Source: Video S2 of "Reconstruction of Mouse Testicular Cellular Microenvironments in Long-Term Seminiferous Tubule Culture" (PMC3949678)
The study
The authors cut mouse seminiferous tubules into fragments of about 1 mm, plate them in DMEM/F12 with 15% fetal calf serum at 37°C, and let cells spread out of them without sorting or purification. They follow the mixed culture of testicular somatic cells and spermatogonia for weeks.

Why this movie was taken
It is part of the basic description of the culture once it is confluent. The printed label says 3-week co-culture; no treatment is mentioned. Cultures are adult-derived unless otherwise stated; strain is not given for this movie. It is a single grey phase-contrast view (time-lapse used a 10X objective) with no fluorescent marker, so cell types are not labelled. One frame per 20 min, 45 h in total. The printed "45 h" is the total duration, not a running clock. The picture appears to be filmed off a monitor: black and pale borders and the grey intensity bar at upper right belong to the display. The scale bar at lower right is not legible.

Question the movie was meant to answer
What, if anything, changes in the confluent cell layer over hours, and where?

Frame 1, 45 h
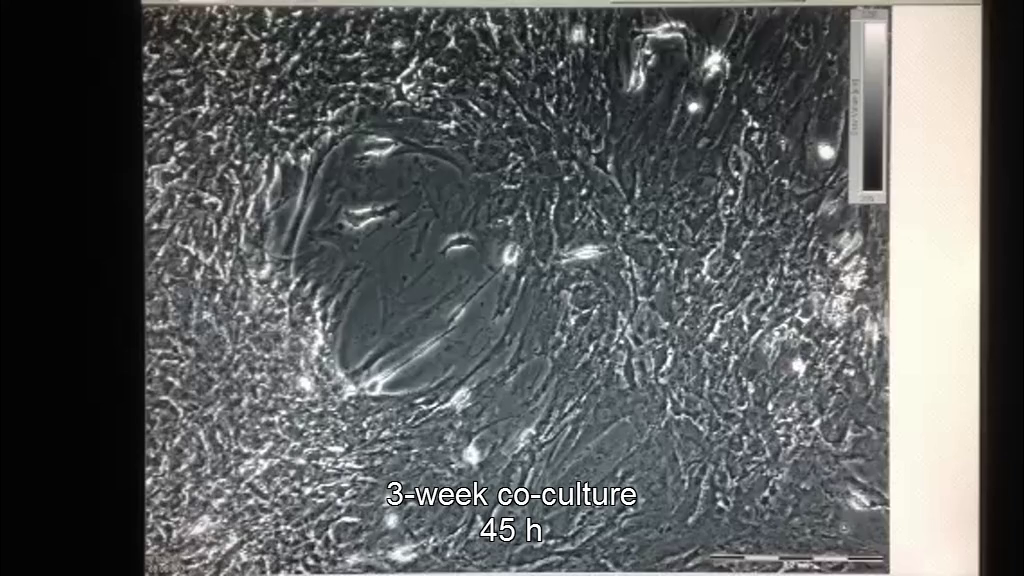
The culture is a mixed community that has migrated out of seminiferous tubule fragments. In the testis, Sertoli cells line the tubule, seal it with tight junctions, secrete fluid into its lumen and support the spermatogonia, while contractile peritubular myoid cells wrap the outside and help lay down the basement membrane. Plated together without sorting, these cells lose the tubule's geometry but may keep their adhesion, traction and secretion. The movie asks whether such a layer, once confluent, is static or still remodelling, and where.

At the start the layer covers nearly the whole field but is not uniform. Small, densely packed cells with strong phase contrast fill much of it, while elongated cells run in aligned streams on the other side, probably myoid or fibroblast-like; without markers, neither identity is certain. Between them lies a smooth, rounded territory with very few cell outlines, rimmed by curved cells and crossed by a taut strand that converges on its edge, which suggests tension. It could be a gap opened by cells pulling apart, a patch of very thin, spread cells, or a fluid-filled dome; one frame cannot decide. Scattered bright, rounded cells are loosely attached, dividing or dying.

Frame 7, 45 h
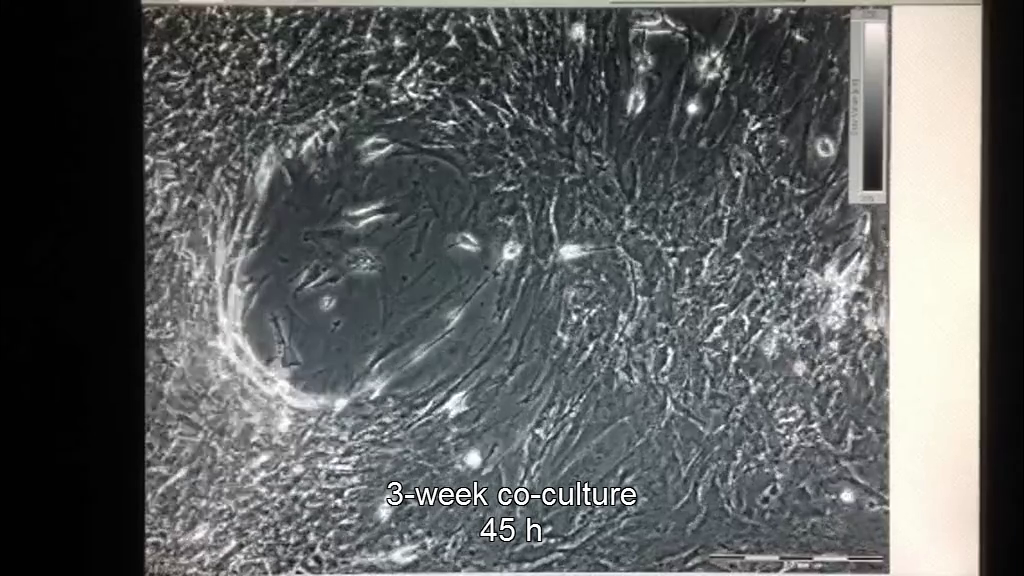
The layer tears loose on one side and recoils, so this confluent culture was holding tension. Each image is held for several frames, so the first stillness is not a biological pause. Between two successive images, probably 20–30 min apart, the margin on the densely packed side moves outward by roughly 60–90 µm, judging by a scale bar that appears to read 0.2 mm. Cells in other monolayers typically move about 20 µm per hour (PMC13469578), so failing adhesions under stored actomyosin tension explain this better than crawling. The retracted cells bunch into a thick, phase-bright, curved rim, as expected if a contractile margin shortens and rounds the opening.

Within the former smooth territory, the fine converging lines disappear and a few spread cells and a rounded one become visible where none could be made out before. A thin covering was probably pulled off cells that hold the dish more firmly. That covering could have been a stretched sheet or the roof of a fluid-filled dome that collapsed. The opposite margin, toward the aligned cells, hardly moves, so the release is local. The several bands of the rim at the end are the blend of two successive images, which already show a further, smaller outward slip.

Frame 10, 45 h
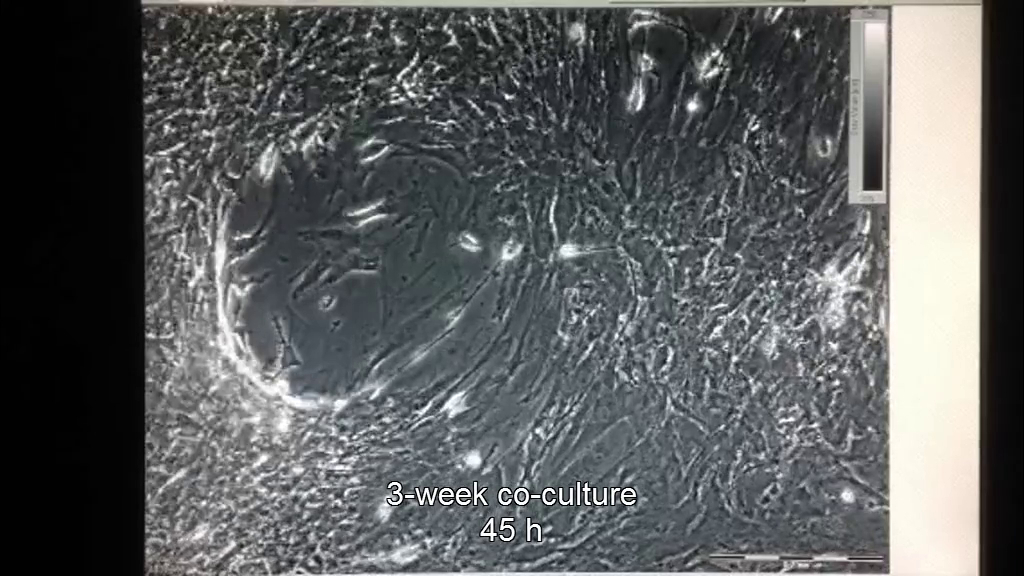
The sheet completes a smaller outward slip on its densely packed side, as edge cells are pulled into line by tension. Only one new image lies behind this interval: the margin settles about 10–25 µm farther out, and its bands resolve into a single narrow, phase-bright cord. The stillness that follows is that image being held, so it says nothing about whether adhesion and pull have come into balance.

Inside the cord, short processes and small angular cells still hold to the newly exposed surface, probably retraction fibres or cells left behind as the sheet pulled away. One cell in the opening changes from granular and bright to flat and angular, suggesting respreading. Among the aligned cells, a smooth patch with an arched outline keeps its shape and contains a small dark spot like a nucleus, so it is probably a large, flat cell and not an opening. Most of the layer stays in place.

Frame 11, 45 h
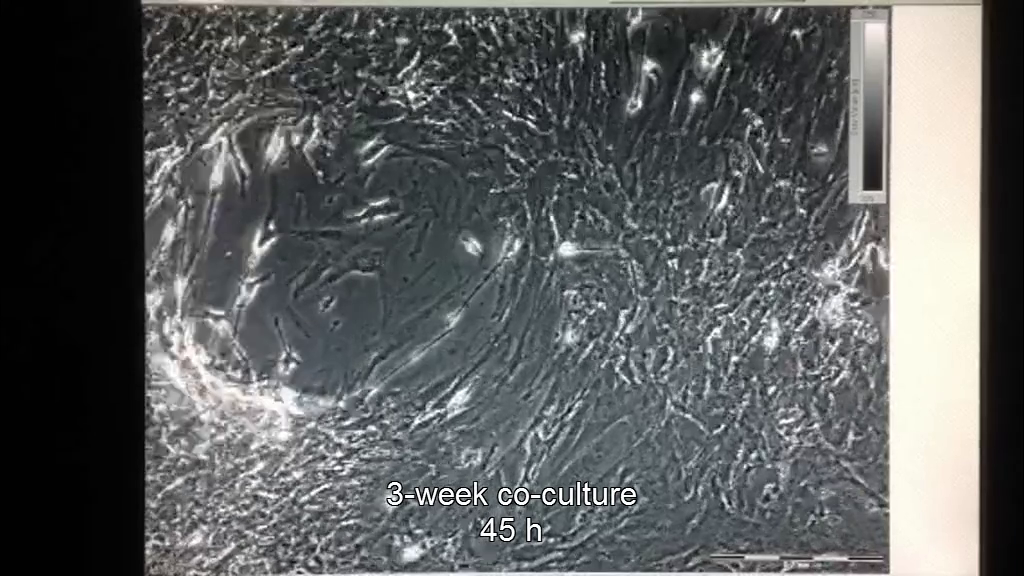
The contractile margin gives way again on the densely packed side, so tension was still stored in the sheet. From one image to the next, the smooth cord disappears and the sheet edge comes to lie roughly 40–80 µm farther out. Its lower part has bunched into a thick, phase-bright mass, as expected if detached cells shorten and pile up.

A broken chain of elongated cells remains close to where processes had gripped beneath the old cord. These cells probably stayed anchored to the dish while their neighbours tore away. Farther out, thin strands span the newly opened strip, apparently stretched between the remaining attachments. The angular cell near the lower rim has become more compact and bright, perhaps partly retracting.

The central rounded cell and the margin toward the aligned cells barely move, so the failure is still one-sided. The flat, arched cell among the aligned cells also keeps its outline, so the release has not reached that region.

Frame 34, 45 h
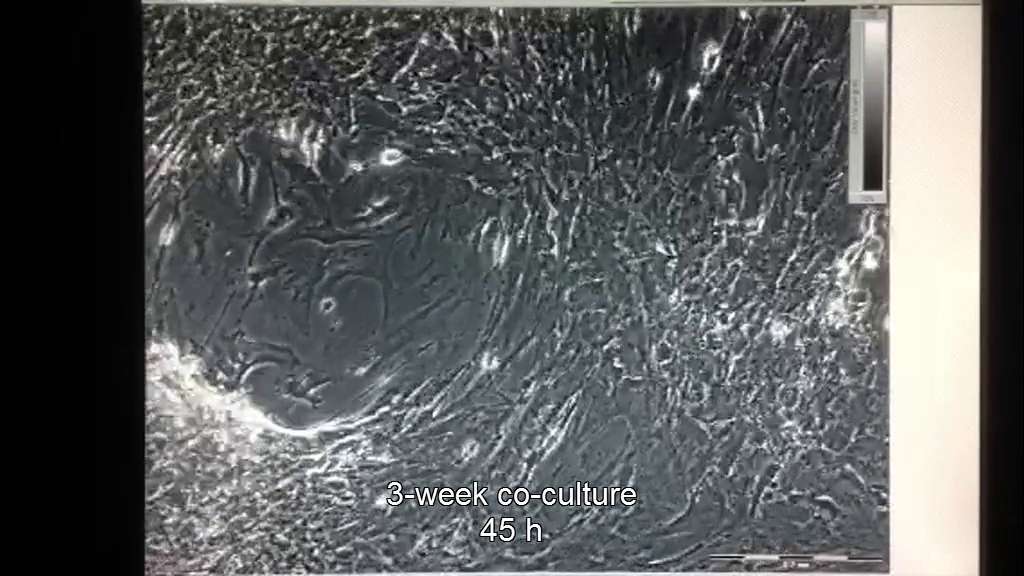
The sheet keeps failing over several images, and the release is no longer strictly one-sided. The outer bridging tissue on the densely packed side thins and clears step by step. The taut strand toward the aligned cells also fades and then breaks, leaving shorter spindle-shaped cells near its lower end; it probably lost an anchorage and recoiled.

The chain of elongated cells persists, and its lower process stays linked to the receding rim as a long tether before thinning, evidence that these cells grip the dish while the sheet pulls on them. Between the last two images, the lower rim slips outward and tightens from a ragged mass into a smooth, phase-bright arc, repeating the earlier tear-then-cord sequence. Flat, curved cells now lie where that rim had been, either left behind or uncovered.

The central cell holds its place but rounds up, perhaps loosening its adhesions; division or death cannot be distinguished. Another cell at the upper margin, already bright, becomes rounder, possibly an edge cell losing its grip.

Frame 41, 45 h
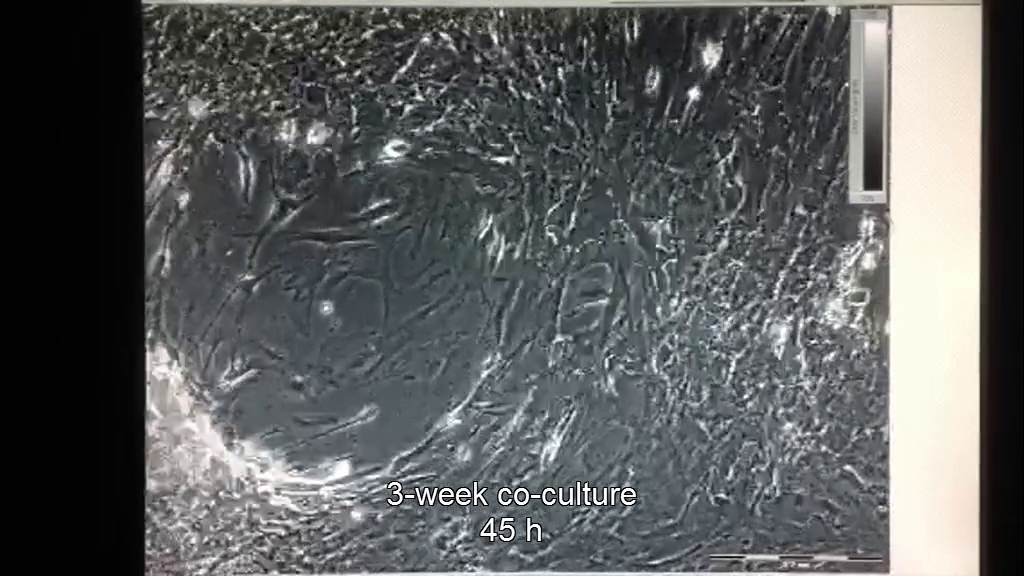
The tension that had been tearing the densely packed side now reorganises the edge around more of the opening, making it rounder. Over two successive images, the lower rim's smooth cord first gives way to ragged strands slightly farther out, then slips again and tightens into a thick, phase-bright arc. This further tear-then-cord cycle fits adhesions failing under actomyosin pull.

In the second of these images, the loose streams along the lower aligned side clear and a narrow cord extends the arc up that side. The aligned cells are therefore being recruited into the contractile margin, no longer just a fixed anchor. An elongated cell now lies isolated on the cleared surface, probably left gripping the dish.

The chain of elongated cells still holds. The central cell stays compact without producing visible daughters, giving no support for division. Among the aligned cells, a small smooth gap crossed by bright lines appears, perhaps a new local opening.

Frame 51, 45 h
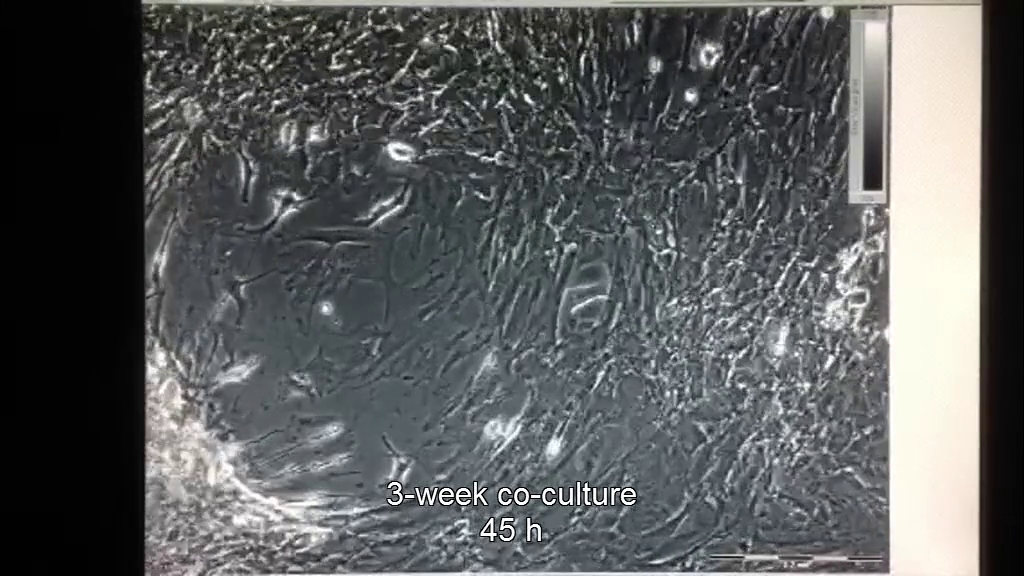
The contractile cord along the aligned side fails, so recruiting those cells into the margin was only temporary and the opening loses its rounded outline. The cord is gone in the next image and the lower rim slips outward again. Compact, bright cells scattered near its former path are probably cord cells that recoiled when their links broke, and a forked cell stays isolated near the old rim.

Several elongated cells or processes now run roughly parallel from the retracted rim into the opening. Their orientation across the edge suggests that they still grip the dish while the sheet pulls on them. The chain that had resisted earlier tears also breaks into shorter, separate pieces, and a cell above it becomes shorter and brighter, consistent with lost anchorage and contraction.

The small gap among the aligned cells persists with clearer lines across it, strengthening the case for a second local opening. The original opening has roughly tripled in area since the start and now enlarges little, although part of its edge lies outside the view. The central cell remains compact and undivided.

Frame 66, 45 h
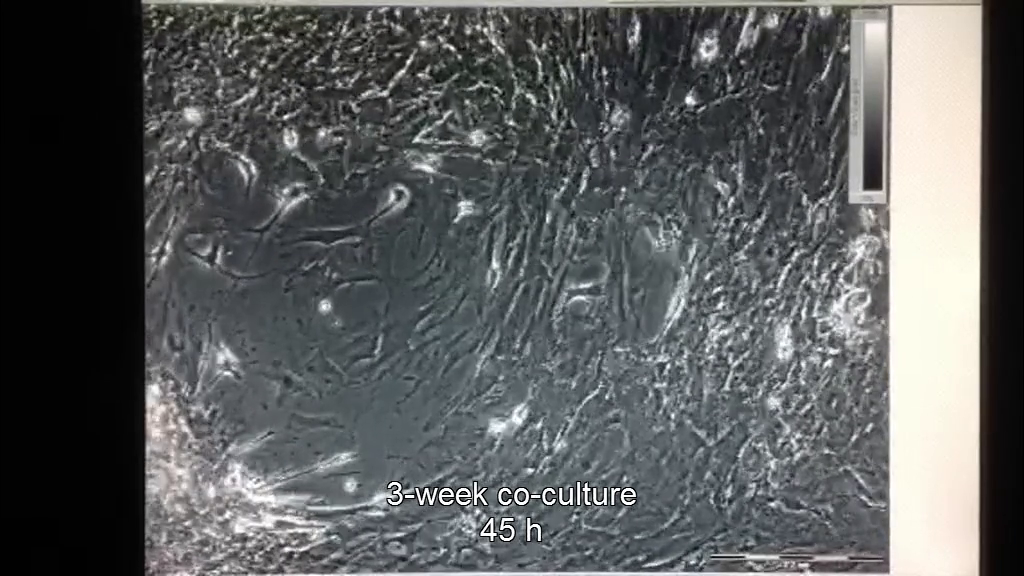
The stored tension now opens a separate gap among the aligned cells, so failure is not confined to the original margin. That stretch first thins into a narrow, smooth strip beside the small gap. In the next image a slender oval has opened there, its far edge gathered into a curved, phase-bright rim, and in the image after that it widens. A band of aligned cells still separates the two gaps. This tear-and-recoil over about an hour resembles the first opening and suggests that pull is distributed through the layer, with weak adhesions setting where it breaks. The bright lines across the smaller gap are the two edges of what looks like one elongated cell stretched over it.

At the original opening, the lower cord frays into ragged strands in the same image as the first oval, while a few elongated cells still bridge the edge. The forked cell near it loses its branched shape, probably by retracting. Higher up, an isolated elongated cell draws one end into a bright knob, whereas a compact, bright cell inside the opening flattens until barely visible. Exposed cells can therefore contract or respread. The central cell remains round and undivided.

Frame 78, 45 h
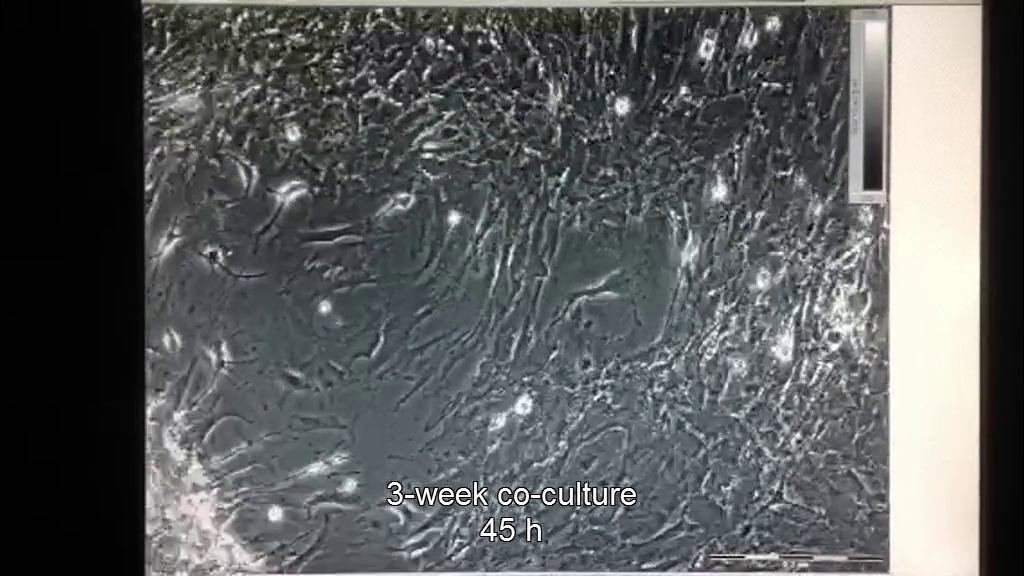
The gaps among the aligned cells merge because the band between them gives way. The band is lost early, from one image to the next, leaving one larger oval. The cell that had been stretched across the smaller gap ends up thin and branched, lying alone inside the oval and probably still gripping the dish. With the band gone, its load would pass to neighbouring cells, which may explain how small tears join. The aligned cells between this oval and the original opening still hold.

At the original opening, the rim on the densely packed side frays while its long bridging cells persist. In the last image it has recoiled into a compact, phase-bright mass, exposing a flat, curved cell and a bright, rounded one. The bridging cells remain as shorter, separated pieces, so their links to the sheet probably broke before their hold on the dish, supporting the earlier anchor interpretation.

The knob-ended cell becomes a dimmer oval, perhaps respreading. The central cell stays round and undivided.

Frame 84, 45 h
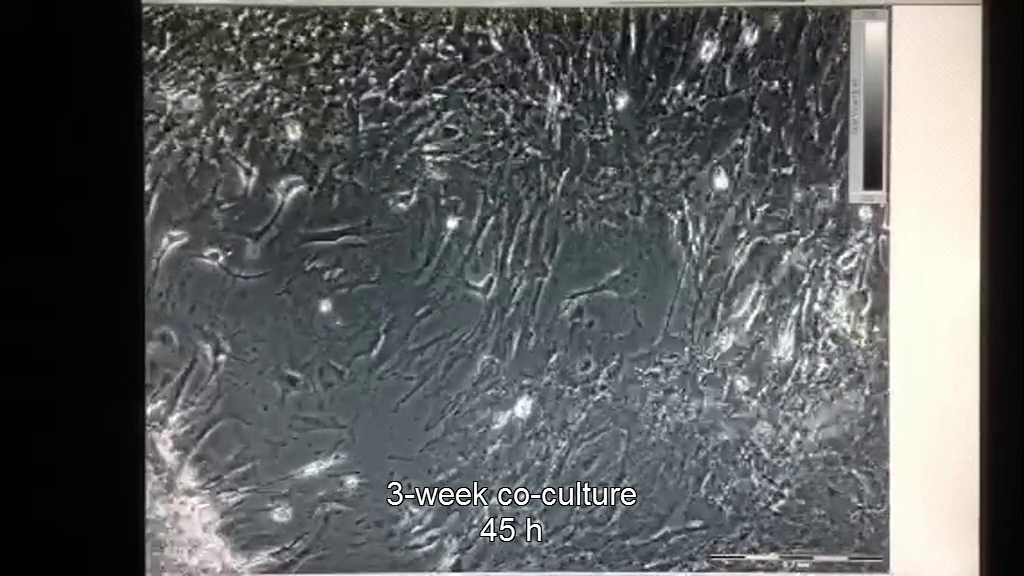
The tension among the aligned cells now spreads into the layer beyond the merged oval. From one image to the next, the tissue outside its far rim changes from a dense mat into smooth, phase-bright ribbons with open spaces between them, as expected if cells lose lateral contacts and are drawn into bundles along the pull. The rim's thick bright knot thins into separate strands, probably as its load is shared among neighbours. Toward the lower side of the oval, cells become fragmented and granular, perhaps losing adhesion or dying.

The stranded branched cell stays anchored but becomes thinner. Between the two openings the aligned band still holds, although a small V-shaped bright edge appears within it, possibly an early tear or the border of a cell changing shape. The central cell remains round and undivided.

These changes all fall within about one imaging interval of roughly half an hour, so their order within it cannot be resolved.

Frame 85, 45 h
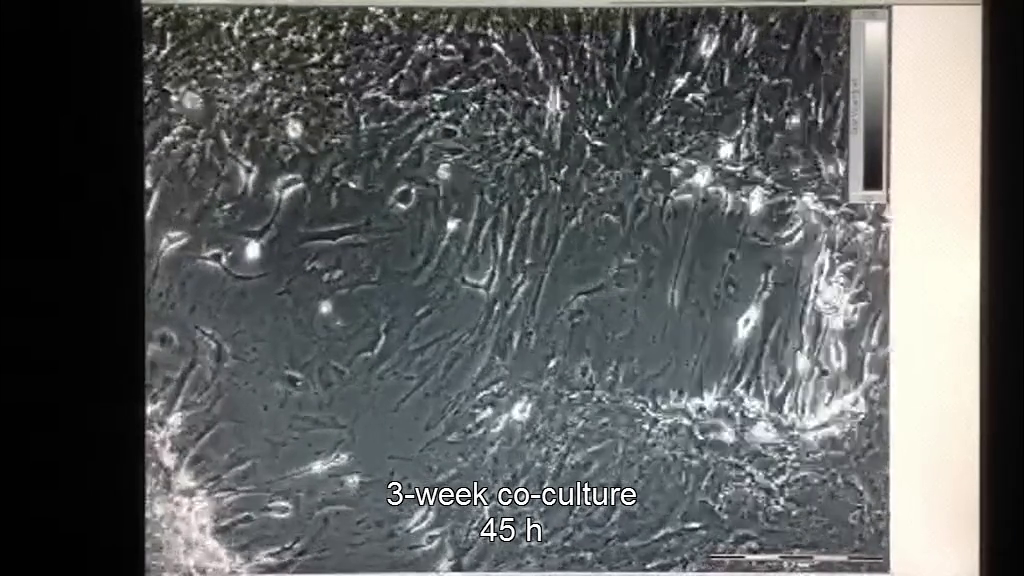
The layer beyond the merged oval now fails, so drawing cells into bundles did not stabilise it. The oval's far rim is gone and the opening extends through the ribbon zone, about three times larger in area than before and roughly 0.3 mm long. Its two long margins have gathered into ragged, phase-bright ridges, as expected if sheet cells shorten and pile up once their links across the gap break. At the far end, a comb of taut, parallel strands still spans between those ridges, probably carrying the load shed by broken neighbours, with a compact clump of cells bunched among them.

The cleared surface is not plainly bare. Faint, parallel, flat streaks cross it at once, so very thin cells or processes that the sheet had covered probably remain attached, aligned with the former pull. One bright, spindle-shaped cell also stays there. The granular tissue beside the oval has partly been drawn into the lower ridge, which favours lost adhesion over death alone.

The aligned band between the openings holds, and its V-shaped edge has not become a tear. The stranded branched cell shrinks further. The central cell stays round and undivided.

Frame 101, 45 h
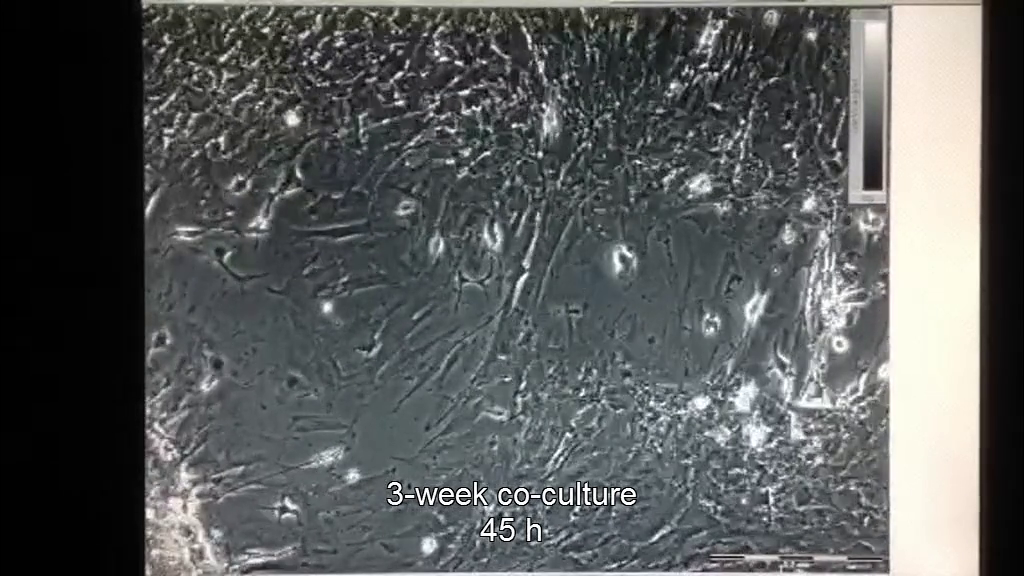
The pull on the far opening eases at its long margins, so this gap stops growing and its edges begin to settle. The phase-bright ridges break up into lower, granular tissue dotted with rounded cells, and the outlines stay nearly in place. Bunched cells are probably flattening back onto the dish, with others rounding up. Inside the gap, the faint streaks give way to scalloped, lobed outlines, so thin, spread cells already cover part of the surface. Load still appears to run through the comb of strands, which narrows into a tighter bundle as the tissue beyond it thins and clears.

Cells left in the gap shed their hold. The stranded branched cell, which had looked to be wasting away, draws in its process and becomes compact and bright. A second compact cell appears beside the bright spindle cell, touches it, then separates and dims; an arriving neighbour or a division both fit.

The aligned band holds, but several of its cells shorten or round up beside a thicker central strand, suggesting fewer cells share the load. At the original opening, the densely packed rim retreats a little farther. The central cell remains undivided.

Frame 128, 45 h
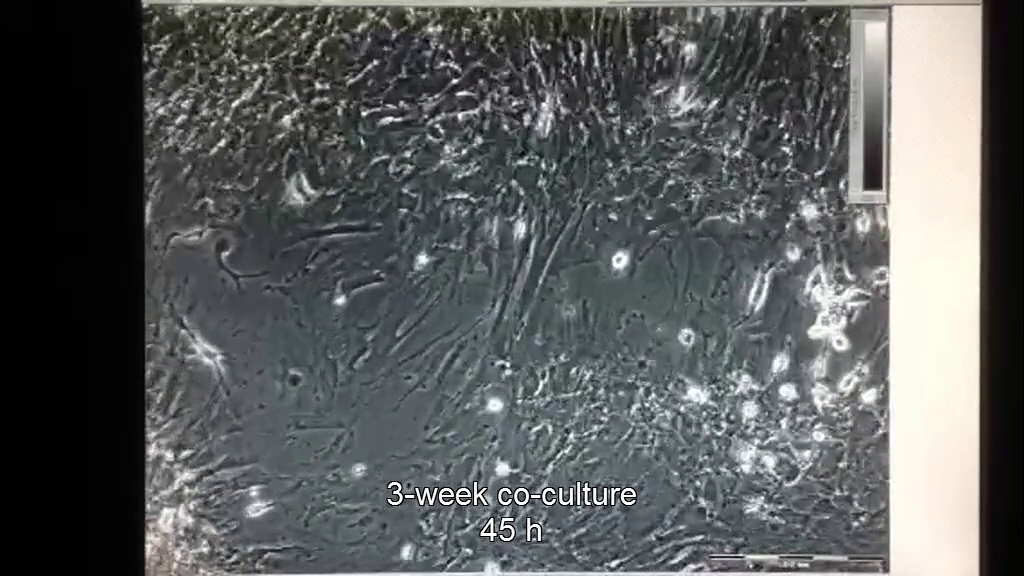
The comb of strands spanning the far opening fails, so the last visible bridge there no longer carries load between the two ridges. Its lower attachments go first: the strands shorten into a knotted, phase-bright clump, and several rounded cells appear near the lower ridge where they had been anchored. Thin strands above the clump linger, then largely disappear in the last step. The opening widens little, suggesting that most of its tension had already been spent.

Released cells respond differently. The spindle cell flattens and trails a long process, then shortens, so it probably keeps some grip. The formerly branched cell lengthens into an oval before rounding completely; entry into division or detachment would both fit, but no daughters appear.

The aligned band still holds, though its central strand becomes less bright and two rounded cells appear near its lower end, possibly cells losing their hold. At the original opening, the bright mass on the densely packed side disperses into looser tissue, and nearby bridging cells retract. The central cell remains undivided.

